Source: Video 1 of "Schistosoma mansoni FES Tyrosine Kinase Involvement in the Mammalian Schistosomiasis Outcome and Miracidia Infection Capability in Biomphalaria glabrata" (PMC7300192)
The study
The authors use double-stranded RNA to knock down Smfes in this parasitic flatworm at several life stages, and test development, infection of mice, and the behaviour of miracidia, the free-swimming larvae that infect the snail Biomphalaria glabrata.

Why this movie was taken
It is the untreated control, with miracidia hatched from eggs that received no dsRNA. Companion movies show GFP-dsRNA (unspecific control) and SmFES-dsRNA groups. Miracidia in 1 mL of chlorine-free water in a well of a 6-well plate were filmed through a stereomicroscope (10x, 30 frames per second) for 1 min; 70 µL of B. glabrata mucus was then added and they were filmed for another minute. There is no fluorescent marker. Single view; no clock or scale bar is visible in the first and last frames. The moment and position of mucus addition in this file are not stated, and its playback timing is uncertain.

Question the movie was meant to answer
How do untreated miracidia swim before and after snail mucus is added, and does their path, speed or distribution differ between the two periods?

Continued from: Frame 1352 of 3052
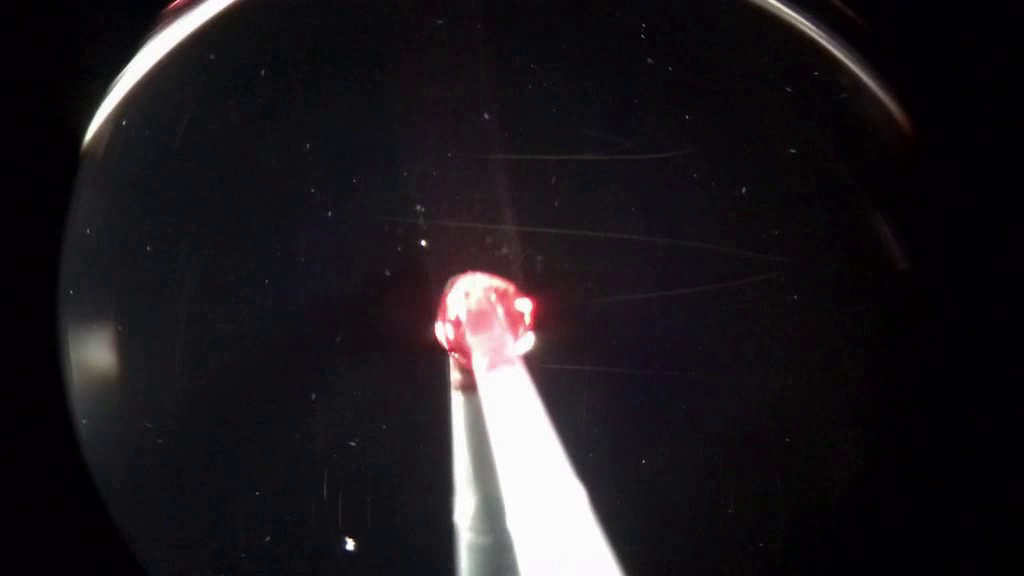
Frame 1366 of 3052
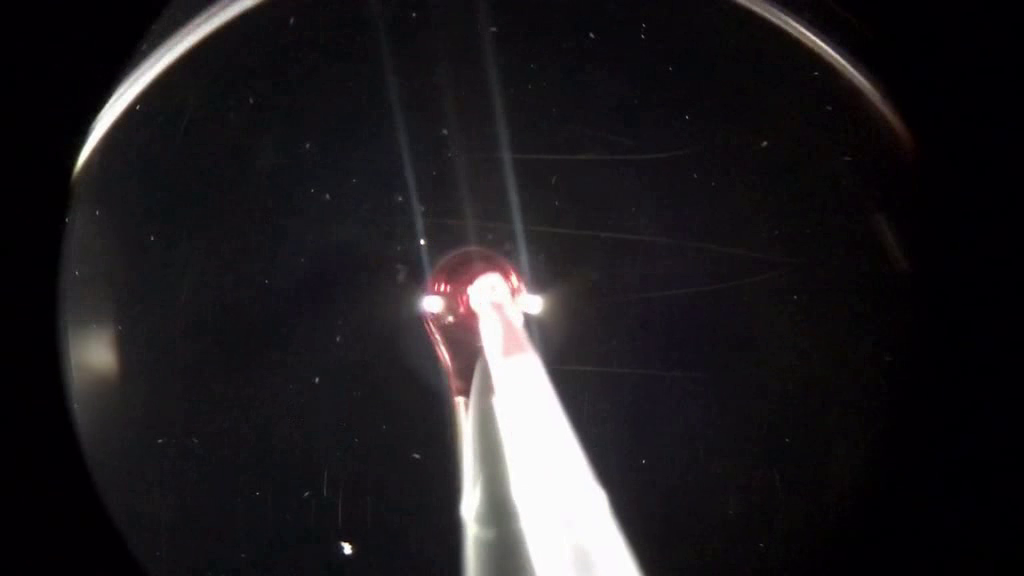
The miracidia are still cruising steadily as the presumed mucus drop makes contact with the water. The separate rounded drop abruptly gives way, almost at the start of the interval, to a smooth curved surface with a neck running up to the probable pipette tip; this persists and broadens, as a liquid bridge would. Light bent by that surface explains the new flanking spots and streaks. This is the first good evidence that mucus could enter the water, though how much has passed is not visible, and a tip merely dipped into the water could look similar.

Beside the shaft, one larva swims toward the tip on a nearly straight course through and after contact, without stopping or doubling back. Its heading was set beforehand, so this is not evidence of attraction; ciliary drive and steering look unchanged. The fixed specks stay in place and the clump only creeps, so no strong jet reaches them. Any cue is probably still confined near the tip, making this the likely start of exposure rather than a response.

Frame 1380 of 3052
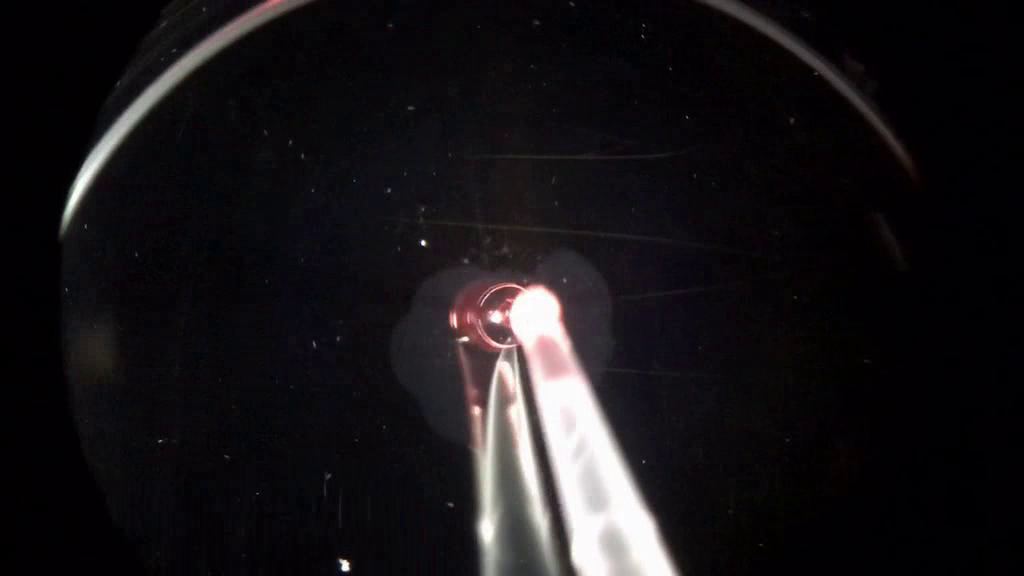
The water is now being set in motion, so this is probably the moment when snail mucus enters the well, while the miracidia still swim as before. The loose clump, which earlier needed hundreds of frames to drift its own width, now moves about that far away from the probable tip, while the specks on the dish stay put. A pale lobed patch also widens around the contact site, and the well's rim highlight shifts, as added liquid or a disturbed surface would produce. The patch could be a spreading mucus film or only a reflection. The tip shifts sideways and its rounded end reappears beside a bright ring, so the liquid bridge may be narrowing or detaching.

One larva beside the shaft keeps a nearly straight, oblique course away from the tip's end, without stopping or doubling back. Since flow could add to its displacement, its speed is no longer a clean measure of ciliary drive. No larvae gather yet; sensory detection and altered steering probably need more time.

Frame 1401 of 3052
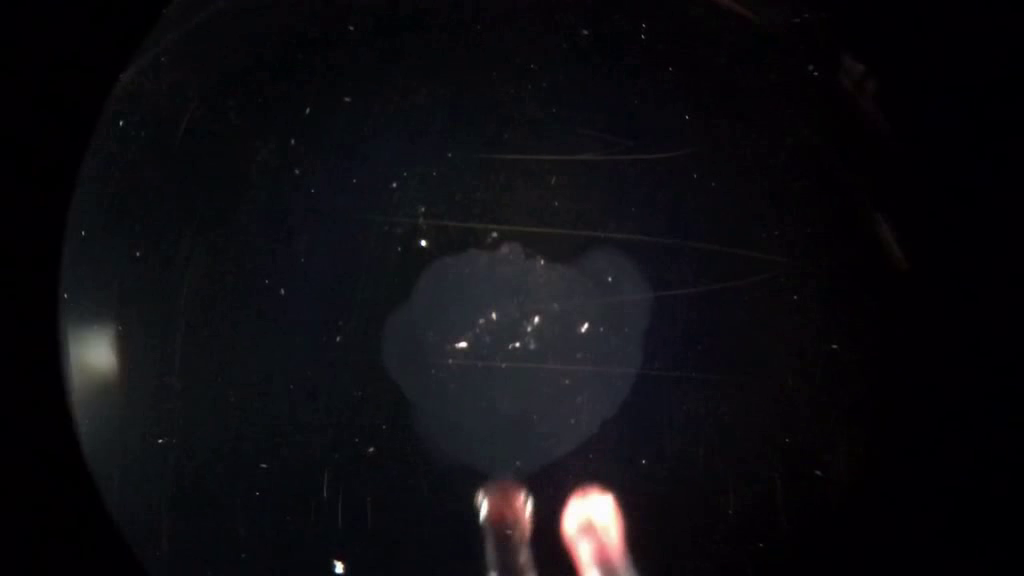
The miracidia are now probably exposed to snail mucus, because the tip withdraws and leaves material behind. The pale lobed patch outlasts the tip and keeps widening, mainly toward one side, which favours a spreading mucus film over a reflection. Glinting bodies appear where the tip detached and then hardly move, so they are more likely bubbles or mucus fragments than the first attracted larvae. The rim highlight fades as the tip leaves, so my earlier reading of its shift as a sign of added liquid was weak.

One small body inside the patch moves outward at about the pace of the nearby edge; it may be carried by the film rather than swimming. Larvae elsewhere remain scattered, with no visible gathering. The film probably spreads faster than dissolved cues can diffuse beneath it, so sensory detection may only be beginning. More specks become visible as glare drops, which is not evidence of more larvae arriving.

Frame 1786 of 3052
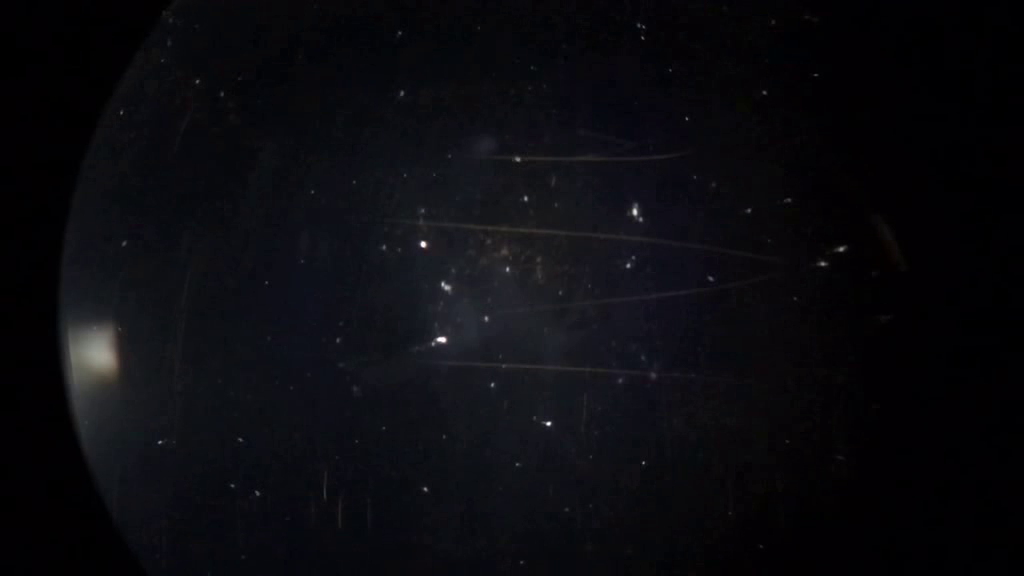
The miracidia change their swimming in this interval: straight search runs give way to slower, tightly turning paths, the switch from searching to host response that snail mucus is expected to evoke. In plain water a larva typically gained about a fifth of the view's width in 60 frames; now the typical gain is less than half of that. The turning begins near the mucus. Of 26 larvae followed within about a third of the view's width of the site, 18 turn sharply in more than a tenth of their steps, against 1 of 46 in the same water before the tip came in and only 2 of 10 farther out. Cue spreading outward to the sensory endings would give that pattern, with the body-wall muscles bending the larva more strongly and more often, although no signal here reports the cue itself.

Flow from the added liquid must be kept apart from this. It carries glinting bodies outward from the site, probably mucus fragments or bubbles; two of them travel together to the far rim. It also moves some bodies along the near rim and takes the loose clump out of view, so part of the apparent slowing near the site may come from drifting material. Repeated sharp reversals of single larvae cannot come from such smooth flow. The pale patch loses its lobes and thins to a haze, and a small wisp drifts off, as spreading mucus would. The granular material at the site was visible before any addition, so it is debris or marks on the dish.

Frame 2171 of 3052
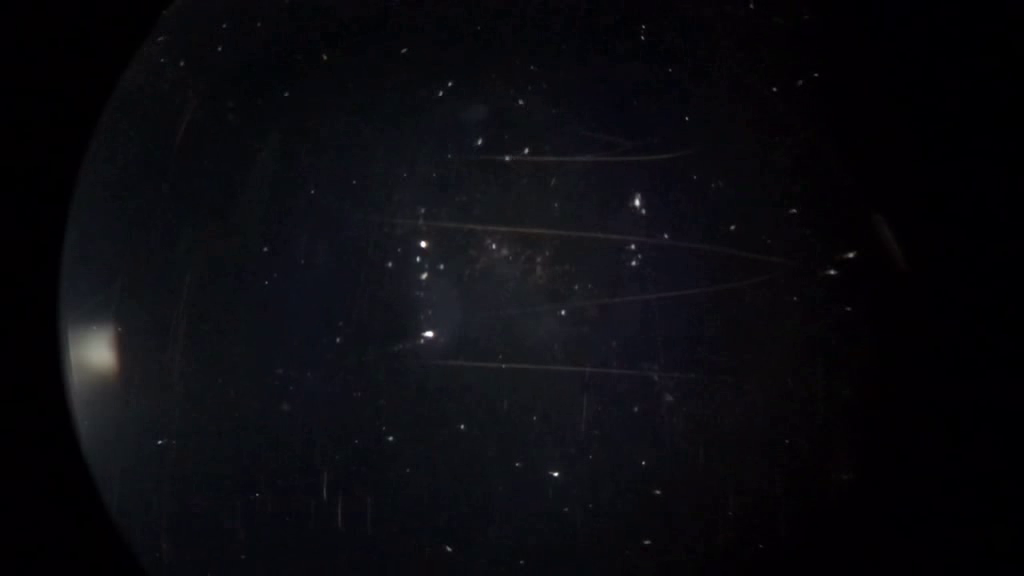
The miracidia are now in full host-response swimming, slow and turning in place, though spread through the well rather than packed at the mucus site. Their typical pace is about half that in plain water, and over a quarter of their steps turn sharply, against a few per cent before. One larva below the site loops within a few body lengths for most of 200 frames; another stays at the edge of the drifting wisp from about frame 1903 to 2065, shifting and reorienting, before it leaves. Turning muscles and a reduced forward drive keep such larvae in one place, which in nature would hold them beside a snail. Others still cross the view in long, fast runs, so the response is not shared by all or not continuous. Larvae farther out now turn more too, with 5 of 13 doing so often, which fits cue reaching more of the water.

Numbers close to the site are no higher than before the addition, so turning has not yet concentrated the larvae there. Several small bodies creep smoothly and very slowly along nearly straight paths, and glints collect into a short column; these are probably mucus fragments or bubbles carried by residual flow.

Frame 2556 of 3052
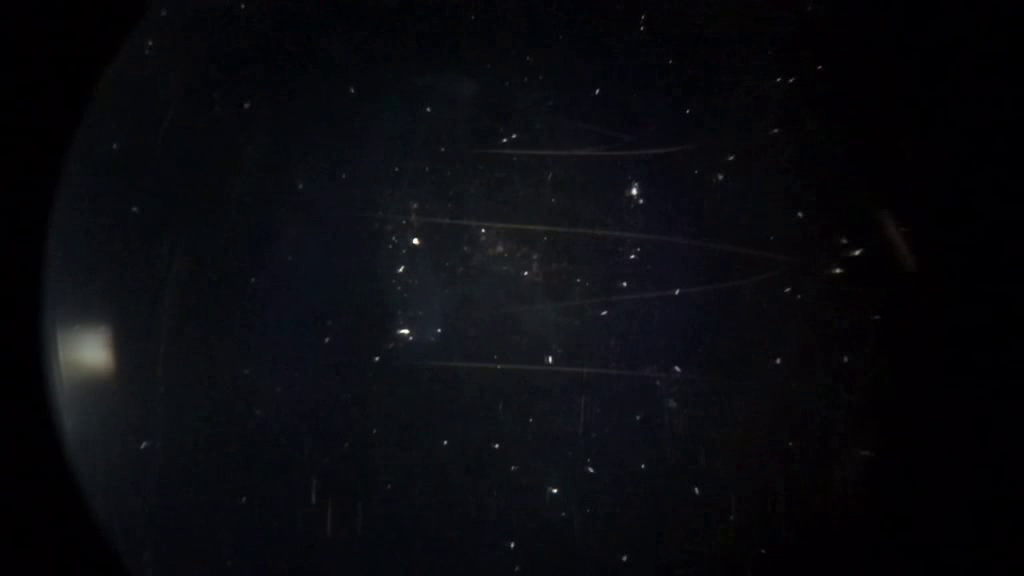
The miracidia keep slowing and turning in place, and local trapping is now visible beside the drifting wisp. Three or four larvae stay close to it from about frame 2170 to 2380, circling past one another within a few body lengths instead of passing through. Two others had met just below the wisp; one swam on, while the other holds almost still there through the rest of the interval. This is no chance crossing: repeated turning keeps the same larvae in the same small volume, and the wisp is the place where mucus is still visible. Whether the wisp draws them or only holds those that arrive cannot be told.

Elsewhere in the well about a third of steps turn sharply and the pace stays near half the plain-water value, while some larvae still make long straight runs. Slightly more larvae than before lie near the addition site. The wisp spreads and fades, so its cue is probably diluting, yet turning has not visibly relaxed.

Some glints in the column keep their places, as mucus fragments or bubbles would. A small shift of the fixed marks and well rim reflects movement of the dish or camera, not swimming.

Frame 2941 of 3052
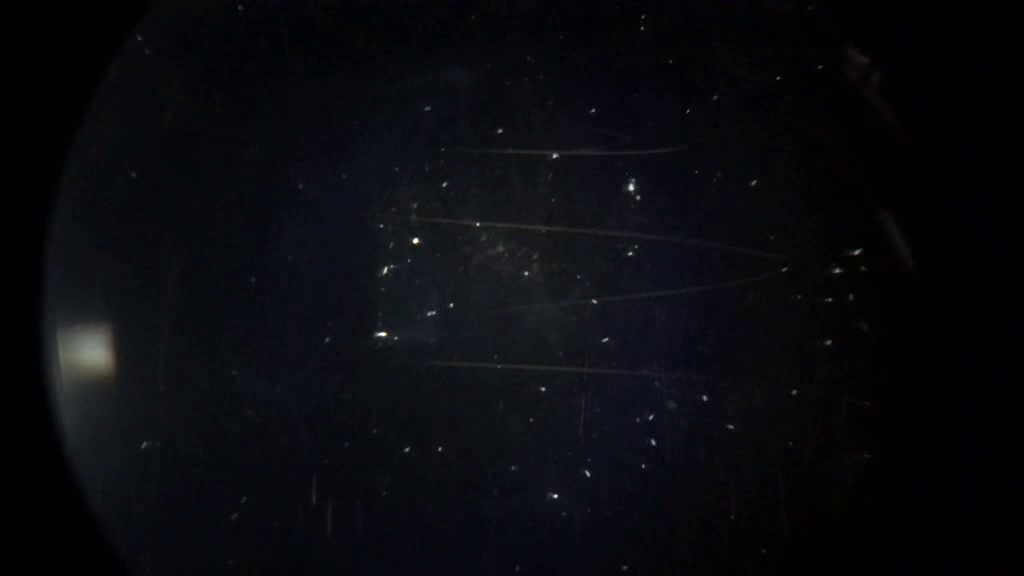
The miracidia remain in host-response swimming and have now gathered loosely around the mucus site. Swimmers within about a sixth of the view's width of it number around seven per view, against about three in plain water, while the outer water holds fewer than before. They do not form a tight, fixed crowd: each circles in its own patch for some tens to nearly two hundred frames and then moves on. Nearly a third of steps turn sharply, and half of the larvae gain less than a third of the distance that a plain-water swimmer covers in 60 frames. Slow, turning larvae leave an area late, so turning alone could build this gathering; steering up a gradient is possible but not shown.

Near the column of glints, three larvae loop in the same small area toward the end, closing to within a few body lengths. At the far rim, the persistent bright pair are glints carried out from the mucus site earlier, while other larvae there come and go.

The two brightest glints in the column creep together away from the site, so some flow or a moving film persists. It is far slower than the larvae and smooth, and cannot account for their turning.

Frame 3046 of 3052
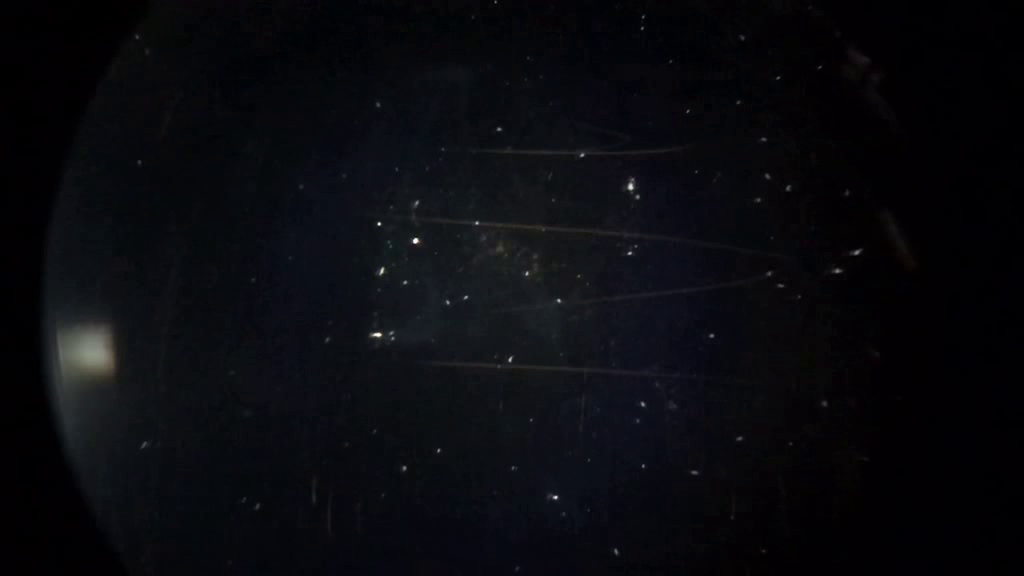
The miracidia are still slow and turning as the movie ends. A group of about three beside the column of glints keeps looping in the same small area through most of the interval, and a larva on the other side of the mucus site stays within a few body lengths almost throughout. About a third of steps still turn sharply, so the host response has not faded over the time filmed. Some larvae continue to cross in fast, straight runs, and between the site and the far rim a trio draws together and breaks up within about 30 frames, a passing encounter rather than trapping.

The loose gathering around the site has eased somewhat but still looks denser than in plain water. At the far rim, the two bodies that keep their places are mucus glints or bubbles carried there earlier, not inactive larvae, and the larvae near them do not build up.

These untreated larvae therefore set a clear reference: fast, straight searching before mucus, then roughly halved pace, frequent sharp turning and modest, loose gathering after it. A failure to make this switch, rather than simply absence of crowding, is what would mark a defect in knockdown larvae.

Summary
*S. mansoni* miracidia swim by coordinated ciliary beating and steer by bending with body-wall muscles. In other work, snail mucus and its peptides make them slow, turn more and gather (PMC6358113). The file's frame rate is uncertain. At 25 frames per second its 3052 frames last 122 s and the tip touches the water at about 54 s, which matches the one-minute-before, one-minute-after protocol better than 30 frames per second does (102 s and 45 s).

From frame 1 to about 1352, the untreated larvae searched in dispersed, fast and nearly straight runs, typically gaining about a fifth of the view's width in 60 frames. Only a few per cent of steps turned by more than 45° between views six frames apart. A few larvae, mostly near the well's edge, looped briefly.

A probable pipette tip was in view by frame 1201, seemed to touch the water by frame 1357, and left a spreading pale patch, probably mucus. From about frames 1450–1550 larvae near the patch slowed and turned sharply, and larvae farther out followed later. To the end of the movie about a third of steps were sharp turns and pace was roughly half the earlier value. Larvae lingered beside a drifting wisp (about frames 2170–2380) and gathered loosely around the site (frames 2556–2941).

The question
Path, speed and distribution all differ between the two periods. The median step fell from about 19 to about 9 pixels per six frames. Typical net gain in 60 frames fell from about 190 to 60–75 pixels. Sharp turns rose from 1–5% to about 30% of steps. Single larvae circling in place, followed view by view, confirm that this is active turning. Smooth flow carried mucus fragments, and may add to the early slowing, but it cannot make larvae double back.

Distribution changed less. Swimmers near the site rose from about three to about seven per view in frames 2556–2941, then eased to about five. The gathering was loose and its members changed.

The GFP-dsRNA movie shows the same change with the same measurement, and so does the SmFES-dsRNA movie, so it is not peculiar to this well. None of the three has a water-only addition. In other work control additions caused small changes in speed and turning rate but did not significantly change path tortuosity or gathering (PMC6358113), which makes mucus the likely cause here.

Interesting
First, turning began near the mucus. In frames 1440–1786, 18 of 26 larvae within about a third of the view's width turned sharply often, against 2 of 10 farther out. Cue spreading through the water may switch larvae one by one. Confidence is moderate, because few outer larvae could be followed. Dyed mucus, with a water-only control, would test whether turning starts as the dye arrives.

Second, larvae stayed beside the wisp and near the site without all stopping there, and others still swam fast and straight. Slowing and turning may by themselves hold larvae where cue is present, without steering toward it. Confidence is low to moderate. Comparing headings toward and away from a fixed agar source would separate the two.

Third, larvae near the strongly lit tip did not turn or speed up together (frames 1219–1351), and one swam up to it. The later change is therefore unlikely to be a reaction to the tip's light or shadow. Confidence is moderate for these few larvae. Lowering an empty tip would test this.

